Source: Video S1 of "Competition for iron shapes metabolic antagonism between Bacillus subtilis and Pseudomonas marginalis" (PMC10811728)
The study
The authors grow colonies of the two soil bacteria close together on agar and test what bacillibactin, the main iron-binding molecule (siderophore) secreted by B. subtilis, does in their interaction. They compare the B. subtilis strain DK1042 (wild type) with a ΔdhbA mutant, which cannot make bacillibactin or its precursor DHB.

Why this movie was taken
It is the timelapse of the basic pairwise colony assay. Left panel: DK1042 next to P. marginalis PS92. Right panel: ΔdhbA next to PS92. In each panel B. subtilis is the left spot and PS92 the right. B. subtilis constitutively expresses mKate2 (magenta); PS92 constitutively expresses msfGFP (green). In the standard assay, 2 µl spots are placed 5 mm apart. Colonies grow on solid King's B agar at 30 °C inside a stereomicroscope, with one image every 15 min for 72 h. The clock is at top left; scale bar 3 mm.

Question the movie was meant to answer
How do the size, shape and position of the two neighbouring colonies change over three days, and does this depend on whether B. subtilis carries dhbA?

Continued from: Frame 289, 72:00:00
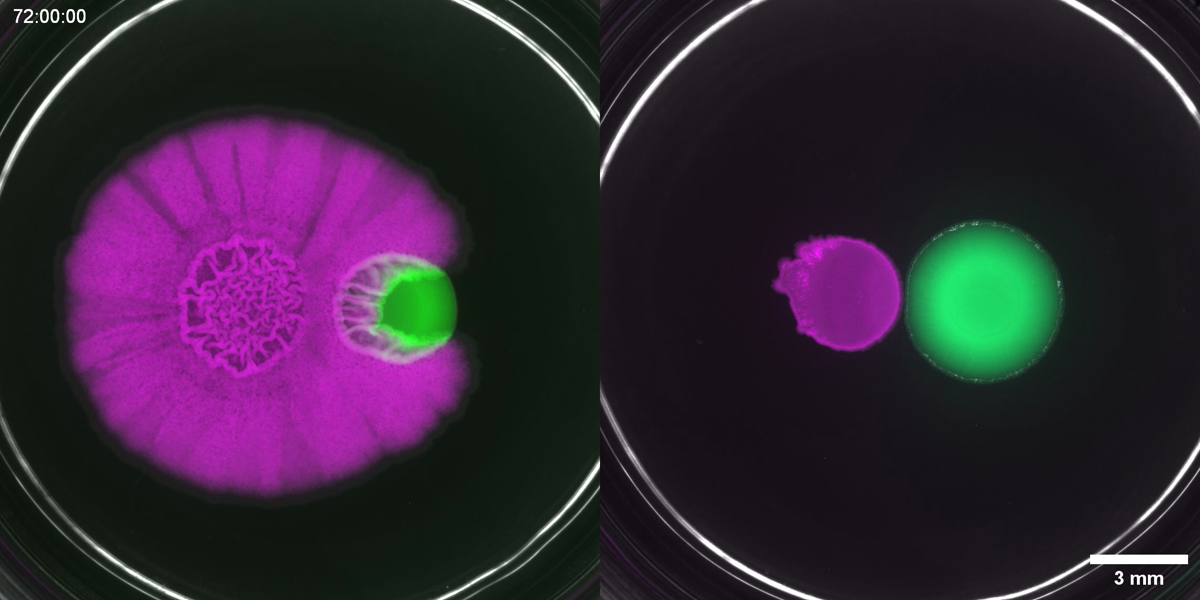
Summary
Two bacterial colonies compete through diffusible molecules and then, beside wild type, by contact. Bacillibactin and pyoverdine are known iron chelators, but iron is not measured here. After a thin early phase, the reporters emerged between about 05:00 and 06:30, no later in ΔdhbA than in wild type. Wild-type *B. subtilis* sent out a sparse fringe from 12:15, which met PS92 by about 15:15–16:45, and the dense mKate2 front followed at 21:15–22:45. Its core wrinkled from 24:15, probably through matrix-dependent buckling, and its periphery kept spreading, from about 3.7 mm (09:15) to 11.5 mm (72:00). From about 33:15 mKate2 entered PS92's contact margin as msfGFP fell there, behind a retreating msfGFP-bright ridge. PS92's msfGFP-rich area peaked near 10 mm² at 33–35 h and fell to about 5.2 mm²; its free edge stalled by about 54 h, and wild type enclosed it on three sides by 72 h.

ΔdhbA stayed small. Its PS92-facing edge hardly moved after 09:15, and far-side lobes grew mainly at 27–36 h, then stalled. PS92 beside it expanded almost evenly from 2.3 to 4.8 mm, closing the gap to under 0.1 mm without visible mixing.

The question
The movie answers the descriptive part clearly. Wild type grew large, wrinkled and enveloping, and reduced PS92 from a disc to a remnant about 2.7 mm across its flanks, with *B. subtilis* occupying ground inside PS92's old border. Beside ΔdhbA, PS92 remained round and doubled in diameter while the mutant stayed small, flat and lobed. Frames at 09:15, 36:15, 54:15 and 72:00 show this divergence.

Dependence on dhbA is supported only partly. There is one pair per strain, the wild-type pair's drops settled wider and left about 1.1 mm of bare agar against 1.6 mm, and no colonies grown alone, complemented strain or iron supplementation are shown. Bacillibactin or DHB loss, direct iron starvation and wild type's sheer size cannot be separated. In pellicles on another medium, blocking DHB synthesis crippled the biofilm whereas blocking only the last step to bacillibactin did not (PMC6697725), so a ΔdhbF pair would be informative.

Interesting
1. PS92's contact zone filled with mKate2 until it neared the level of the surrounding colony, while weak msfGFP persisted in pale strands inside the old border (36:15–72:00). *B. subtilis* therefore invaded or overgrew PS92 in place; a msfGFP-bright ridge ahead of it suggests that some PS92 cells were packed together. Wild-type B. subtilis similarly invaded *B. simplex* colonies using motile cells and toxins (PMC5515258). I am confident of the invasion, not of killing or of which species lies on top. Confocal sections, viability dye and colony counts from the band would test this.

2. ΔdhbA grew lobes only away from PS92, then stalled, while mKate2 in its PS92-facing part rose. PS92 may withhold iron by pyoverdine, with local relief on the far side; faster-growing variants are an alternative. The asymmetry is clear, but the cause is uncertain. Mutants grown alone, a pyoverdine-deficient PS92, and restreaking and sequencing lobe cells would distinguish these.

3. PS92's free edge stalled beside wild type while facing open agar, although PS92 of equal age kept spreading beside ΔdhbA. This suggests long-range iron or nutrient depletion, or an inhibitor. I am moderately sure that the neighbour matters. Local iron or nutrient addition and a PS92 iron-starvation reporter could test it.

